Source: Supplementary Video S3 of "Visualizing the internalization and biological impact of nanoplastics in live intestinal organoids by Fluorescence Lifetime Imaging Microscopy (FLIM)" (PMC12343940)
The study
The authors grow small intestinal organoids from adult stem cells, expose them to model plastic nanoparticles (under 200 nm) doped with a deep-red dye, and use live confocal and fluorescence lifetime microscopy to study how the particles interact with the gut epithelium and whether they affect cell function.

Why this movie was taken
It belongs to the tests of mitochondrial function. A live pig jejunum organoid in basal-out orientation (basal cell side facing the medium) was filmed after 3 days of treatment with NP D, a negatively charged polystyrene-based particle (used at 10 µg/mL); an untreated control was filmed separately. Green: wheat germ agglutinin (WGA), a cell membrane label. Yellow: TMRM, a dye that labels mitochondria according to their membrane potential. Magenta: NP D. Single panel, single confocal plane, one frame every 2.59 s for about 2 min (clock printed in seconds). The field is about 61 µm wide; scale bar 10 µm.

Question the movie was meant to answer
In an organoid treated with NP D for 3 days, where are the particles, and what do the mitochondria look like and do over two minutes?

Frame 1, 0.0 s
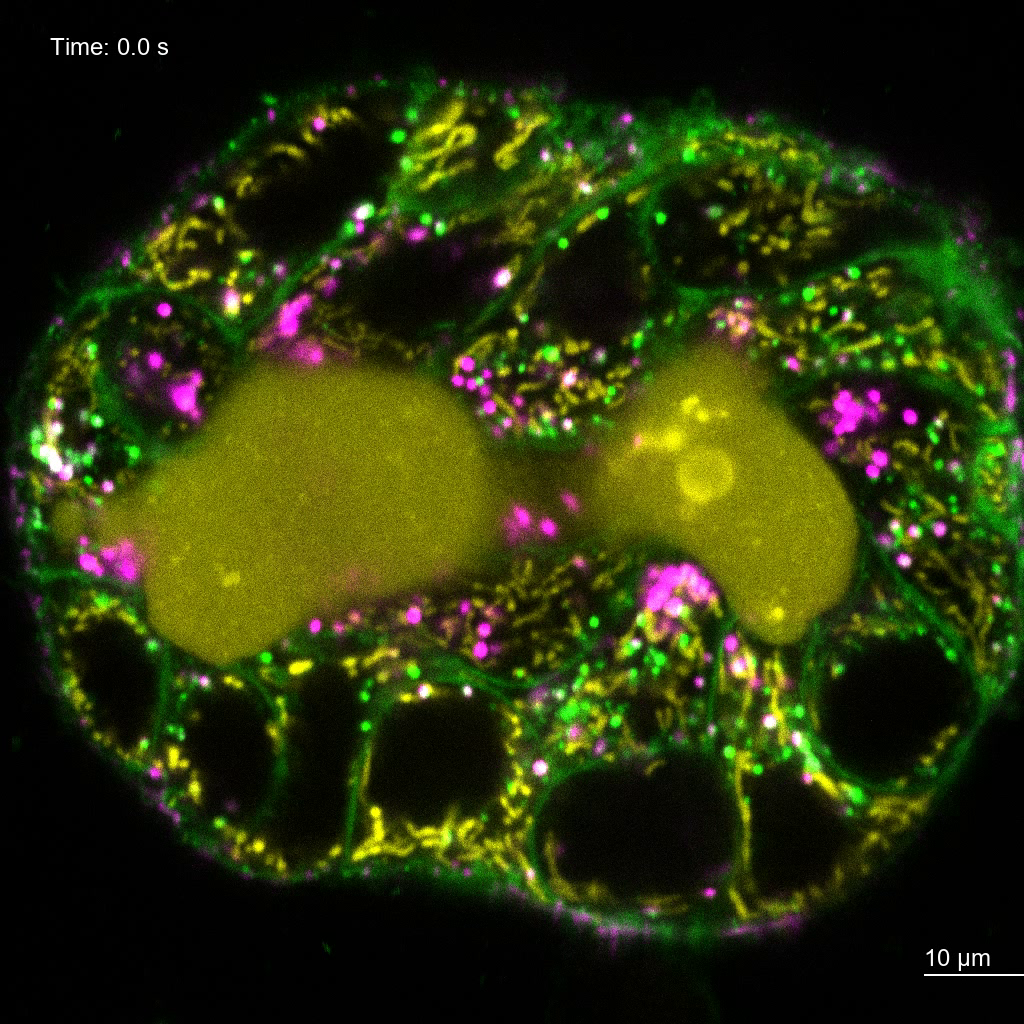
This is a closed intestinal epithelium: a single layer of cells grown from pig jejunal stem cells, wrapped around an inner lumen. The basal cell side faces the medium and the apical side faces the lumen, so the added particles meet the basal surface first. Mitochondria power the epithelium's transport and renewal; TMRM, a cation, accumulates in them according to their membrane potential, so the test is whether three days of NP D has depolarized, fragmented or stalled them.

Most cells still hold polarized mitochondria, since TMRM picks out sharp threads and short rods around the dark, unlabelled nuclei and along lateral borders. Their form varies: long, curved tubules in some cells, short pieces in others, partly because one plane cuts the networks at different angles. NP D sits along the basal rim, in puncta through the cytoplasm and in dense clusters near the lumen, so particles have probably been internalized and carried apically. Some puncta overlap with WGA, consistent with endosomes or lysosomes, though one plane cannot prove it. A few particles lie in a dimmer bridge between two bright lumen pockets; this could be a narrow part of the lumen or, since its TMRM is less than half as strong, cytoplasm veiled by out-of-focus lumen. Diffuse TMRM fills the lumen, so it does not report mitochondria there; apical efflux and binding to secretions or shed debris are possible causes. Without the control, no NP D effect can be inferred yet.

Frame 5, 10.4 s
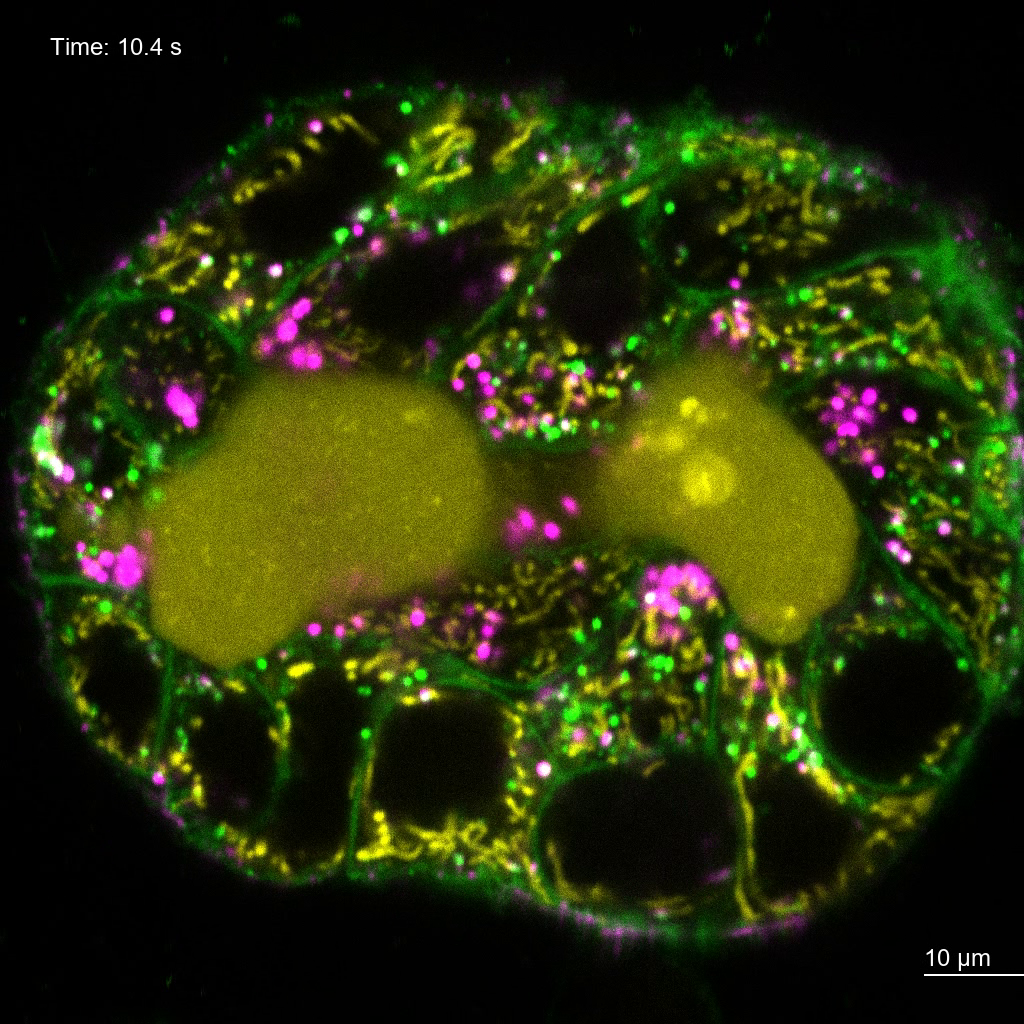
The epithelial cells keep their mitochondria energized while their vesicles shuffle around them: over 10 s the TMRM-labelled tubules hold their brightness and general layout, bending and shifting only slightly, with no clear fission, fusion or loss of potential.

The endolysosomal system is livelier. Some WGA-positive vesicles change position between frames. On an upper-left lateral border, one that was already beside a WGA/NP D-positive spot at the start stays close to it throughout; such contact does not show fusion. NP D clusters mostly stay in their cells, as expected of slow, probably lysosomal stores. Several now resolve into separate round puncta, suggesting packed vesicles rather than one aggregate, although a small focus change could sharpen them together.

In the larger lumen pocket, a TMRM-bright fragment appears at 2.6 s and is gone by 7.8 s, like drifting debris. In the smaller pocket, a hollow sphere about 3 µm across shows a brighter core that shifts inside it, perhaps a shed cell fragment. The NP D puncta in the bridge barely move while the luminal haze over them fades, so they probably sit in apical cytoplasm or are held in mucus.

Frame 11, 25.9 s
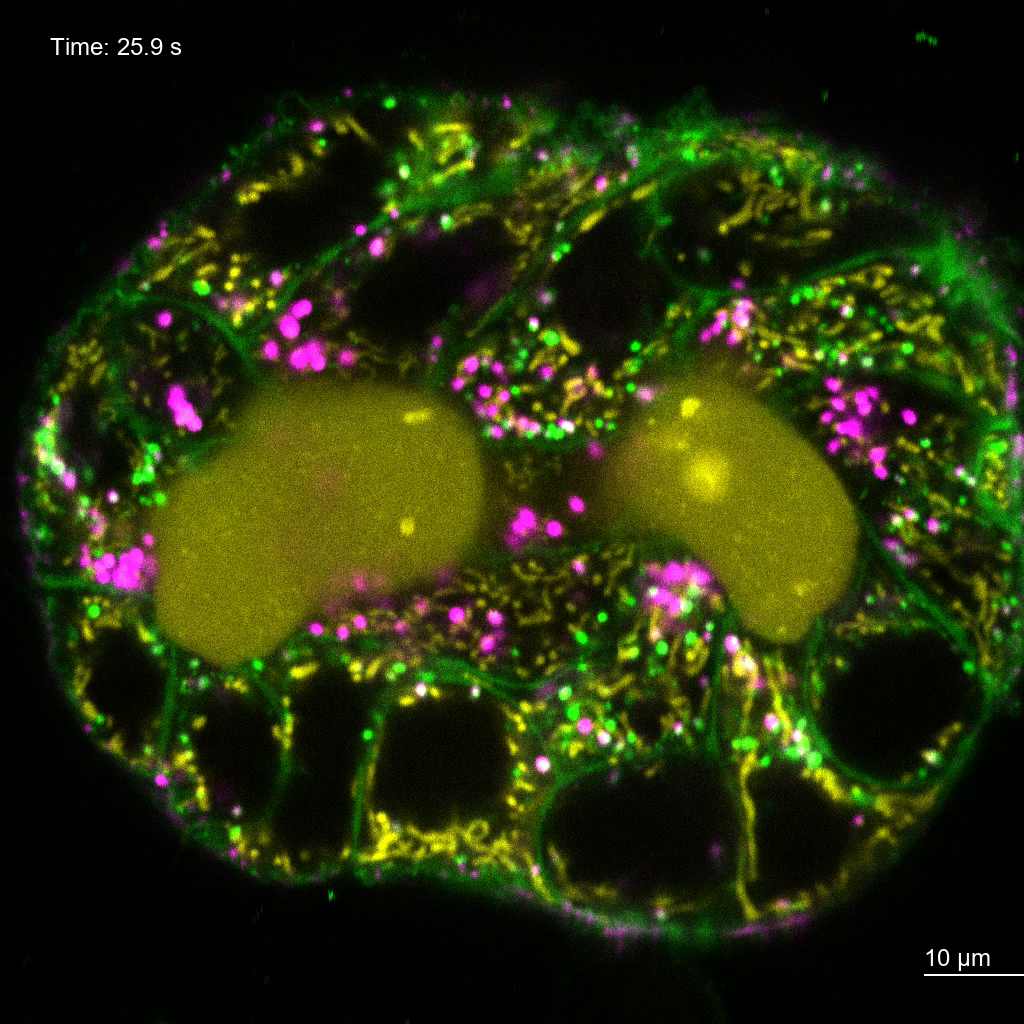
The epithelium keeps its mitochondria polarized while their profiles change: TMRM still marks the long thread along a lower lateral border and the basal network beneath a nucleus. In the upper cell beside the thick WGA-labelled border, long folded tubules are cut down to short rods, while in the upper-right cell short pieces look longer and more branched. In an upper-left cell, curved profiles give way partly to a row of round dots. Opposite changes in neighbouring cells fit movement through the plane better than fission in one cell and fusion in another.

From about 13 s, fine TMRM-positive threads become visible in the bridge between the two lumen pockets, and the smaller pocket's bridge-side edge recedes by almost 1 µm. The bridge is therefore at least partly apical cytoplasm, with its nearly stationary NP D cluster inside a cell. A small change in depth probably revealed the threads.

NP D stores elsewhere also stay put while smaller WGA-positive vesicles reshuffle, consistent with slow, late endolysosomal compartments. In the larger lumen pocket, a TMRM-bright particle appears at 18.2 s, vanishes, and returns from 23.3 s, as mobile luminal debris would. Diffuse luminal TMRM has fallen about 7% since the start.

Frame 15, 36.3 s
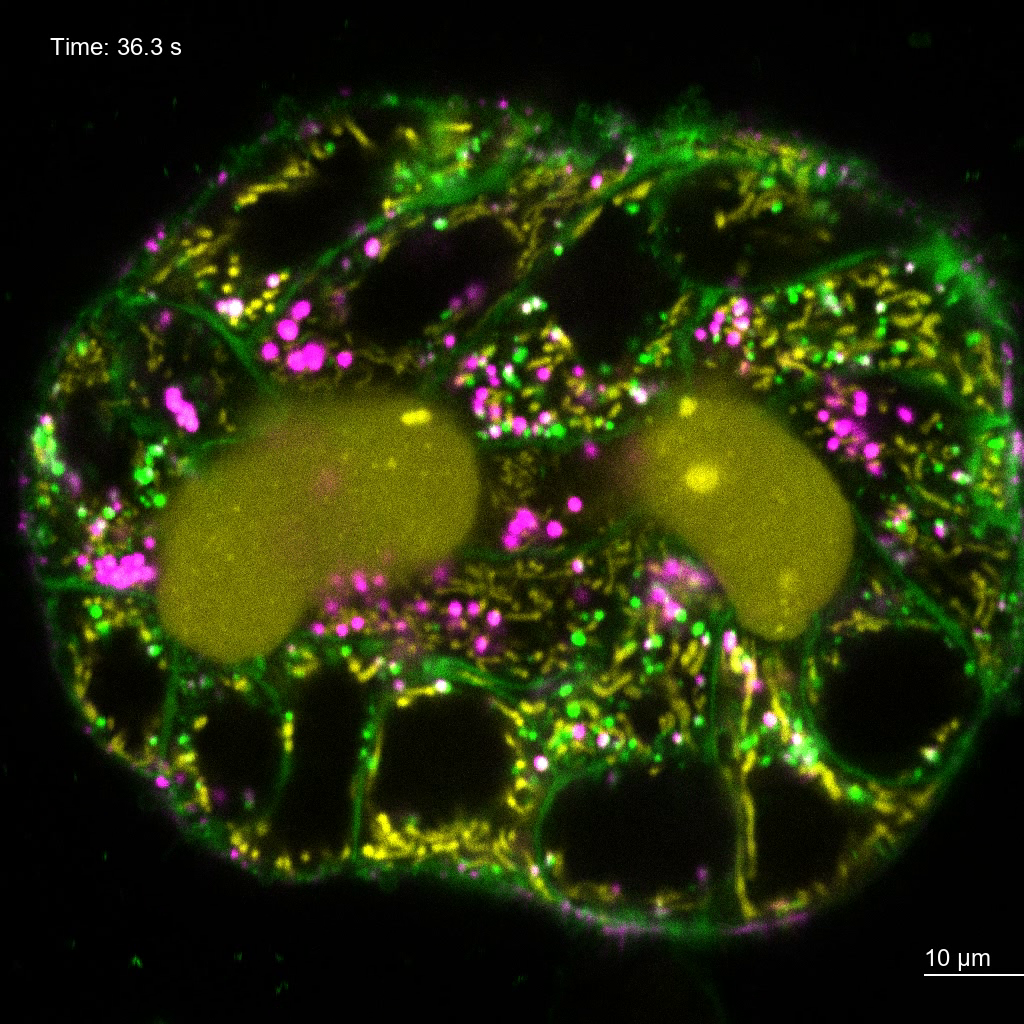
The epithelium keeps its mitochondria polarized, and at 36 s the NP D-loaded cells still show no visible wave of depolarization or fragmentation. TMRM keeps marking the basal network under the lower nucleus and the long thread beside the lateral border. Beneath the bridge, scattered dots give way to longer threads, while the branched tubules in the upper right cell shorten. Both lumen pockets shrink in section by about a tenth, most obviously at the smaller one's bridge-side edge, and a nearby NP D cluster blurs. A change in depth explains these opposite changes better than fusion and fission, because structures above and below the plane come into and out of it in opposite ways.

Endolysosomal traffic continues. In an upper-left cell, a hazy NP D-associated spot becomes sharp and strongly WGA-positive at 28.5 s. A WGA vesicle about 2 µm away is still separate then and fades only by 36 s, so the spot probably came into the plane rather than gaining WGA by docking. A WGA/NP D-positive pair also sharpens near a nucleus by 33.7 s, perhaps moving into plane. Most NP D clusters hold position.

In the larger pocket, one small TMRM-bright particle vanishes by 28.5 s while larger luminal bodies stay put, probably held in mucus.

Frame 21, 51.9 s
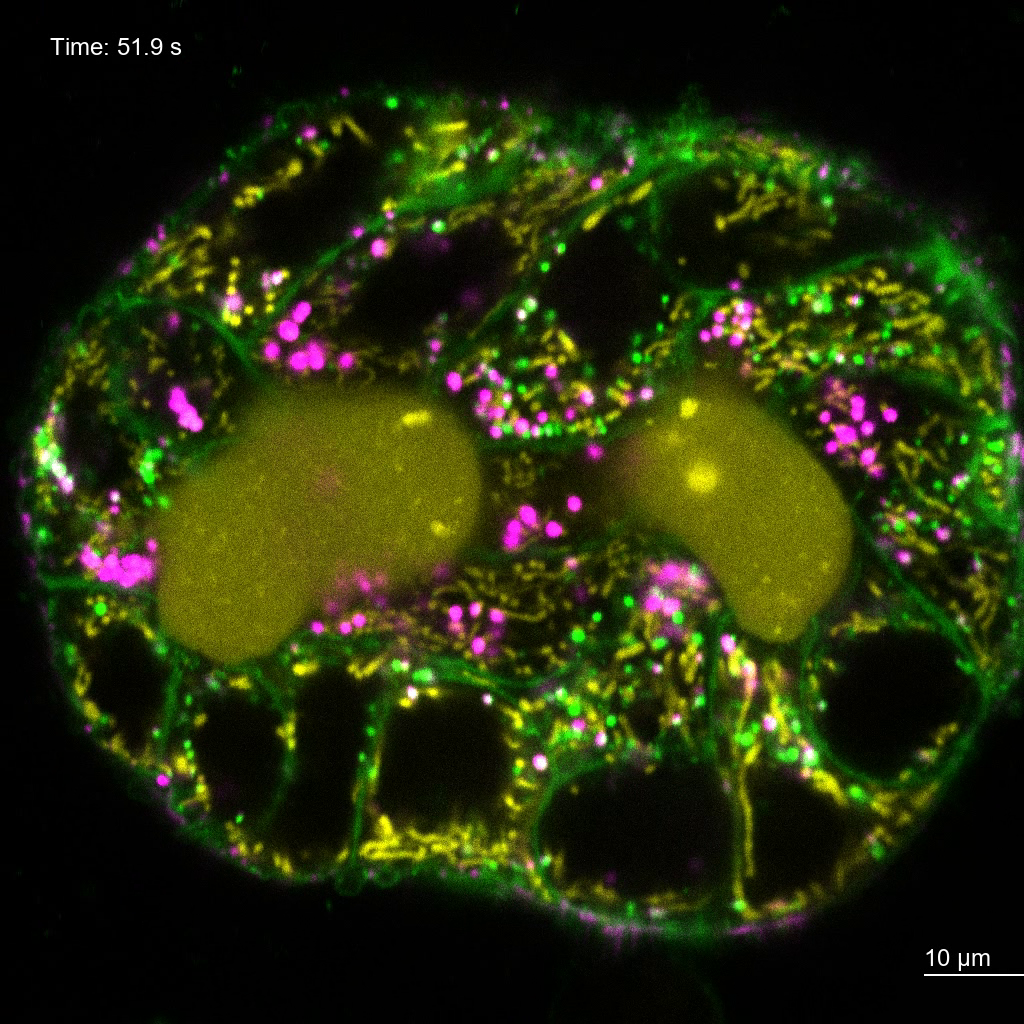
The epithelium keeps its mitochondria energized to 52 s: TMRM retention in the basal network under the lower nucleus and in the long lateral thread shows no collapse of membrane potential. Beneath the bridge, the cell's mitochondria show longer, curved threads as several nearby NP D puncta fade, so a small shift through the network probably exposed them; fusion is not demonstrated.

Most NP D stores remain in place, though the cluster beside the smaller lumen pocket resolves into more distinct puncta, while smaller WGA-positive vesicles keep changing position. The upper-left NP D spot becomes hazy again and loses much of its WGA signal, as a vesicle passing through the plane would.

In the smaller lumen pocket, TMRM-positive debris wanders in the lower lobe, fading and rebrightening before leaving the plane by 49.3 s. It seems only loosely confined, whereas the larger bodies stay fixed in this interval, as if held in mucus. Diffuse luminal TMRM is now about 14% below its starting level in both pockets, while mitochondrial contrast holds; bleaching or slow loss of dye from the lumen could cause this, and it does not report membrane potential.

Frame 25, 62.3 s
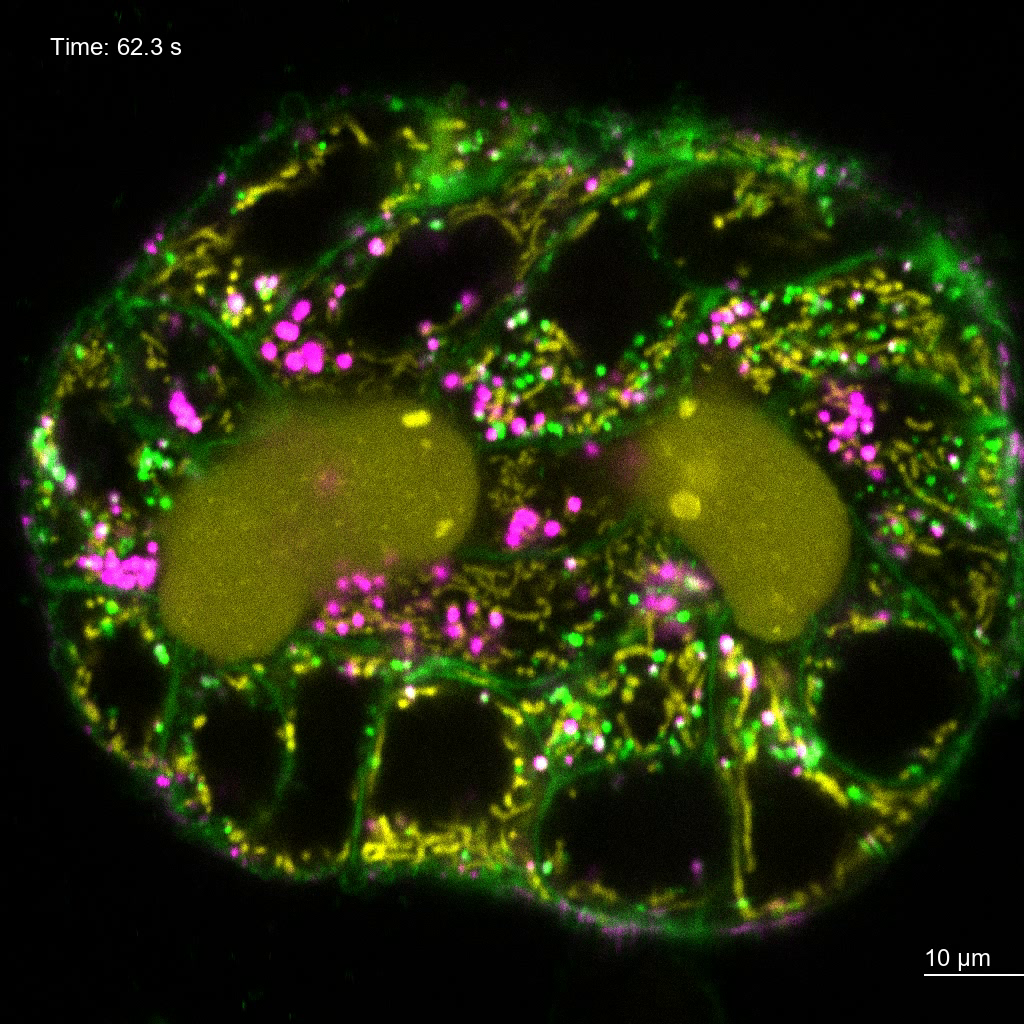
The epithelium keeps its mitochondria polarized past one minute of filming: TMRM still fills the basal network under the lower nucleus and the long lateral thread. Longer, curved tubules now arc over an upper nucleus and around a small lower one, but these cells are probably being cut at a slightly different depth, so elongation is not shown.

The NP D stores point the same way. Beneath the larger lumen pocket, a hazy patch resolves by 62 s into many separate puncta in the apical cytoplasm, while the cluster beside the smaller pocket blurs. A change in depth explains this better than new uptake, since stores on opposite sides of the plane would change in opposite ways. In the right-hand cell, puncta draw into a tighter group, perhaps through local endolysosomal movement.

In the smaller pocket, the TMRM-bright body, just under 2 µm across, moves almost 2 µm toward the bridge-side wall, mostly by 57 s. It leaves a dim disc where the larger sphere lay at the start, so it probably moved out from over or within that sphere. It is therefore only loosely held, while its neighbour near the top stays put.

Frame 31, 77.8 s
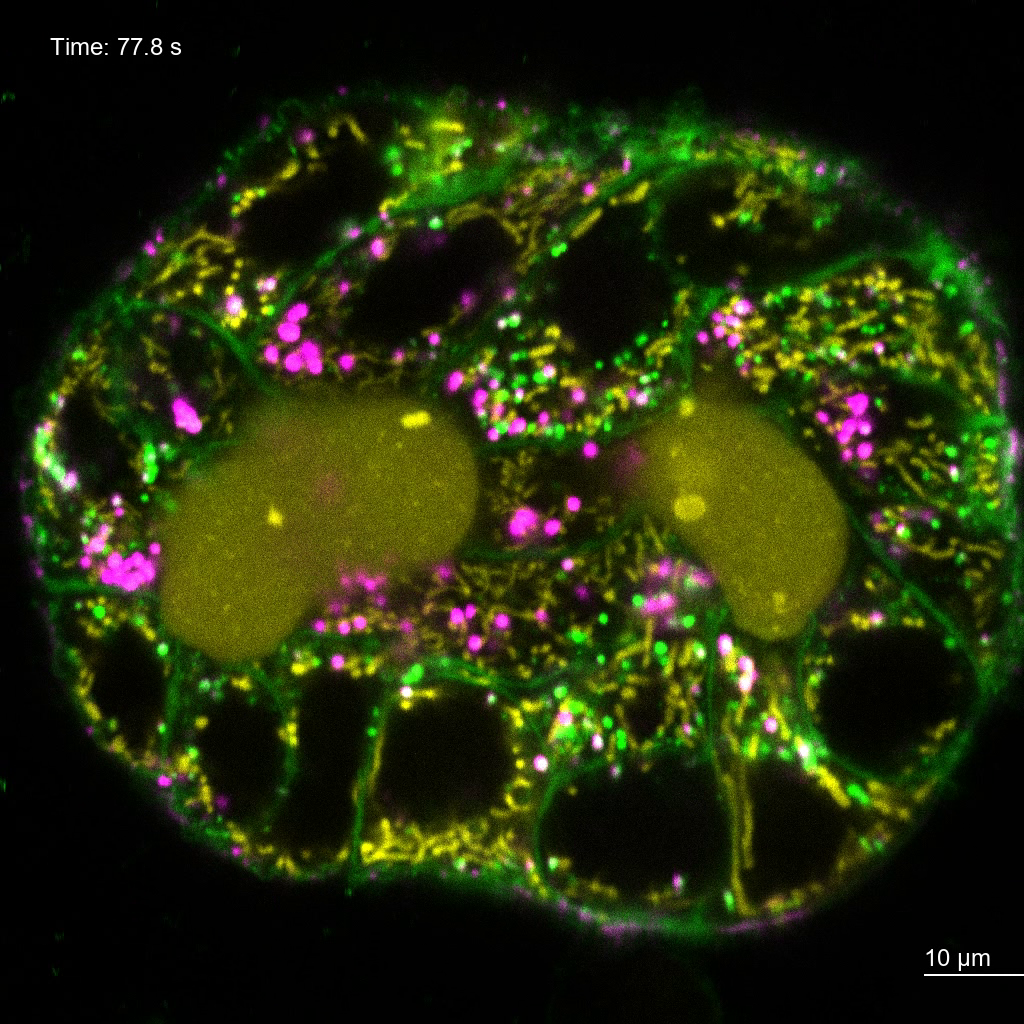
The epithelium keeps its mitochondria energized through 78 s: the basal network holds its TMRM. The long lateral thread dims by under a tenth after 62 s as a second, fainter thread becomes plainer beside it, which fits the plane passing between two mitochondria better than a loss of potential. Beside the lower middle nucleus, a hooked profile closes into a small ring, about 1 µm across, from about 70 s, perhaps a tubule curling on itself. Lasso and donut forms are stress-associated in gastric epithelial cells (PMC12377718), but one loop in one plane is no evidence of NP D toxicity. The arc around the small lower nucleus breaks into shorter profiles while a fan of threads sharpens near the smaller lumen pocket, so changing depth remains simpler than fission.

NP D stores hold their cellular positions. Some puncta beneath the larger pocket blur again, supporting a depth change over uptake or release, while small WGA-positive vesicles keep reshuffling.

In the smaller pocket, the TMRM-bright body has settled after its earlier move, while debris reappears in the lower lobe. In the larger pocket, one fragment fades from its bridge-side edge by 70 s and another appears mid-lumen at 75 s; whether they are the same is unclear. Diffuse luminal TMRM is now about a fifth below its starting level.

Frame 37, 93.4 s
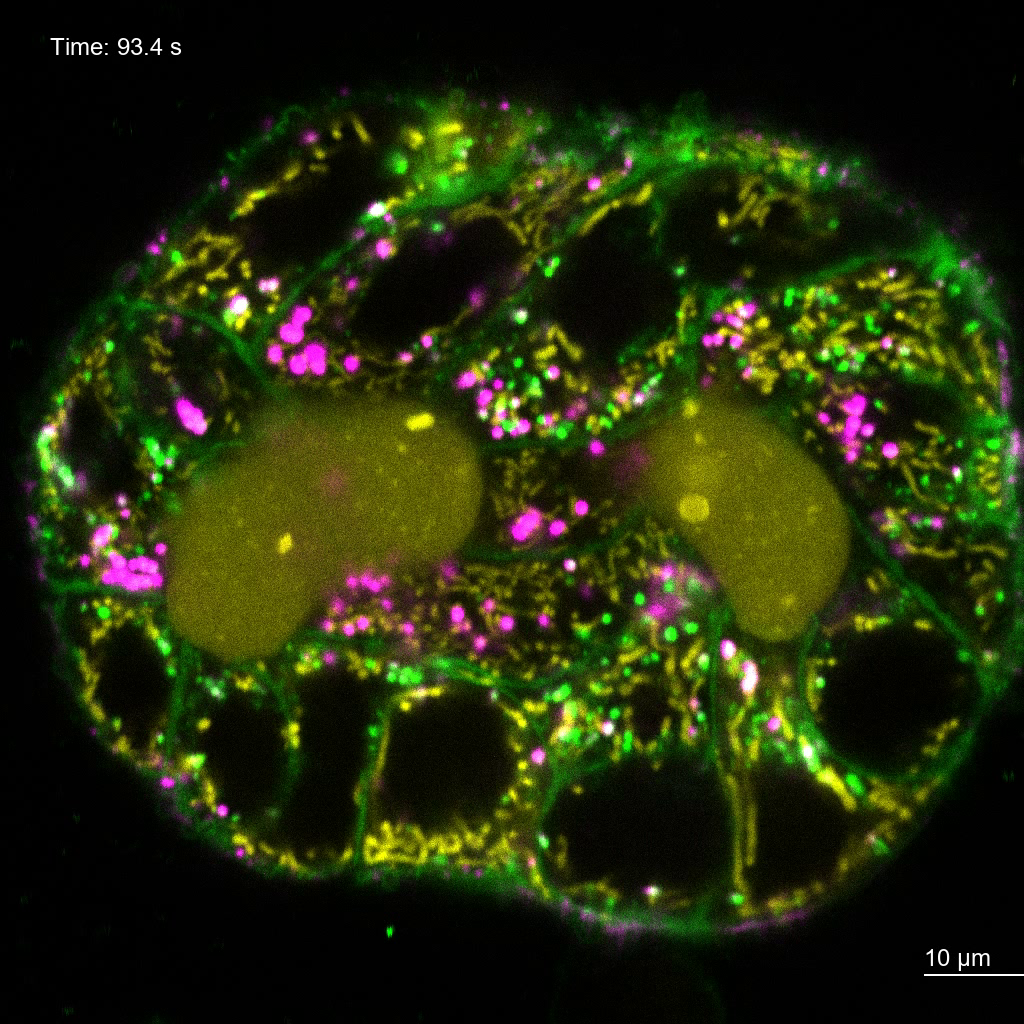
The epithelium keeps its mitochondria energized to 93 s: TMRM retention in the basal network and the now paired lateral threads changes little over this interval. The small ring beside the lower middle nucleus is no longer recognizable, so it may have opened or left the plane. Either way, it was not a lasting stress-type form.

The NP D stores still mostly stay put, but one compartment clearly moves: in the right-hand cell, a bright punctum beside the tight group travels about 1.5 µm away from it between 78 and 93 s. It stays bright and in view while its neighbours shift far less, as if one NP D-loaded endolysosome were being carried along the cytoskeleton. Along an upper-left lateral border, a haze beside an NP D punctum sharpens from 88 s into a spot strongly positive for both WGA and NP D, most simply a compartment entering the plane. Puncta beneath the larger pocket sharpen slightly as the cluster beside the smaller one becomes hazier, again favouring a depth change over uptake.

In the larger pocket, the mid-lumen TMRM-bright fragment drifts gradually, about 1.5 µm away from the upper wall, suggesting viscous contents. Debris in the smaller pocket's lower lobe brightens and fades again, while its bright body stays settled.

